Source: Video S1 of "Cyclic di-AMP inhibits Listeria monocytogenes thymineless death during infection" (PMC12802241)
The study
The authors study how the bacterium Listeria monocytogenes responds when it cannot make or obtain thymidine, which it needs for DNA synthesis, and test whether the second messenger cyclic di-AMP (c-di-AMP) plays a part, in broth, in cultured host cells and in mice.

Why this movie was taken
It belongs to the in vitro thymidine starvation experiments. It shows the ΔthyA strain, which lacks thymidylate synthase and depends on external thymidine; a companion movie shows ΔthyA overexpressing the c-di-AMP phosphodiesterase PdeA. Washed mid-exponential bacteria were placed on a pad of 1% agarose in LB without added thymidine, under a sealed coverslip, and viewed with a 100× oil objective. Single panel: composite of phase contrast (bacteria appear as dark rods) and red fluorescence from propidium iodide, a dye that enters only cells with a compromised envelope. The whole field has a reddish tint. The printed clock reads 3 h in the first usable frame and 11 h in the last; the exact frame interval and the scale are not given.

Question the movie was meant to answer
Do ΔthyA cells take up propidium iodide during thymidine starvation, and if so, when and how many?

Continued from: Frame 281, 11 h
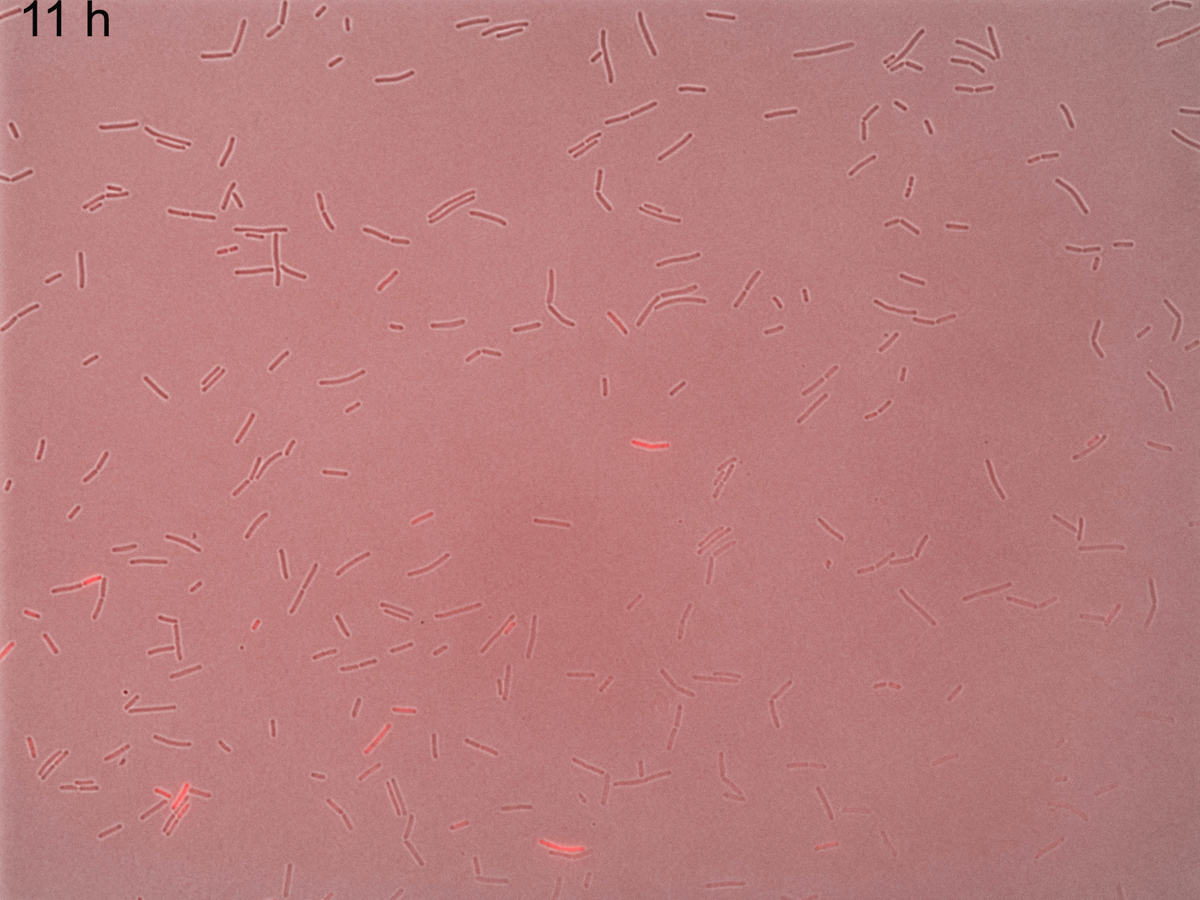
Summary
Without thymidylate synthase or added thymidine, *Listeria* should run short of dTTP, so replication should falter while wall and protein synthesis may continue. The movie shows growth, not replication, in one view per time point. The longer rods gained about 7% in length between 3 and 4 h, then progressively less, and elongation ended by 7 to 8 h, with no clear new divisions through 11 h. One rod became propidium iodide-positive by 5 h, before growth had fully faded elsewhere, and a second by 8 h; each was then about a tenth shorter, consistent with turgor loss. Several other rods contracted by 5 to 10% between 6 and 7 h and took up dye only gradually afterwards, and many more cells failed between 9 and 11 h. Stained rods kept their shape and enough nucleic acid to bind dye, so their walls outlasted their membrane barrier. Most cells still excluded dye at 11 h. Accumulating starvation damage is a plausible cause, but ageing on the sealed pad could contribute. The movie does not show c-di-AMP.

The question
Yes, some ΔthyA cells take up propidium iodide, late and unevenly. None was clearly positive at 3 or 4 h, one was from 5 to 7 h, two at 8 h with others faintly tinted, and about six or seven at 9 h. By 11 h, about twenty of roughly 220 rods were stained, around 8 to 9%; a stricter cut-off for faint cells gives about 6%. Counting is limited by the tinted background, joined cells, lost focus toward one corner and the gap from 9 to 11 h. In the companion movie of ΔthyA overexpressing PdeA, which should lower c-di-AMP, a few rods are stained at 3 h, almost half at 8 h and nearly nine in ten at 11 h. That contrast suggests c-di-AMP helps starved cells keep their envelope intact. In *Lactococcus*, cells unable to make c-di-AMP accumulate osmolytes and lyse more readily (PMC8092236), which offers a possible mechanism. These are single fields, and neither movie can attribute uptake to thymidine loss without a fed control.

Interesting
1. Contraction can precede dye entry. Several rods shortened by 5 to 10% between 6 and 7 h but stained clearly only at 9 or 11 h. Most rods stained at 11 h had already shortened by more than 6% by 9 h, against about 6% of unstained rods. Turgor may fall through small leaks before the membrane passes dye. Confidence is moderate for the order and low for the mechanism; minute-scale imaging with a membrane-potential dye would test it.

2. Joined cells fail separately. At 11 h one chain segment is stained while its neighbours stay dark, suggesting closed septa and differences between sisters, perhaps in chromosome state. Confidence is moderate for independence and low for the cause. Membrane and DNA stains, with lineage tracking from before starvation, would test both.

3. Stained cells cluster regionally. At 11 h more than half of the clearly stained rods lie in one quarter of the field, and few or none in the sharp region diagonally opposite, so the blurred corner is not the only reason. Local oxygen, drying or nutrients could shape survival, but chance and shared ancestry could produce the same pattern, so confidence is low. Refocused, replicate fields with thymidine-fed controls, ideally under microfluidic flow, would test it.

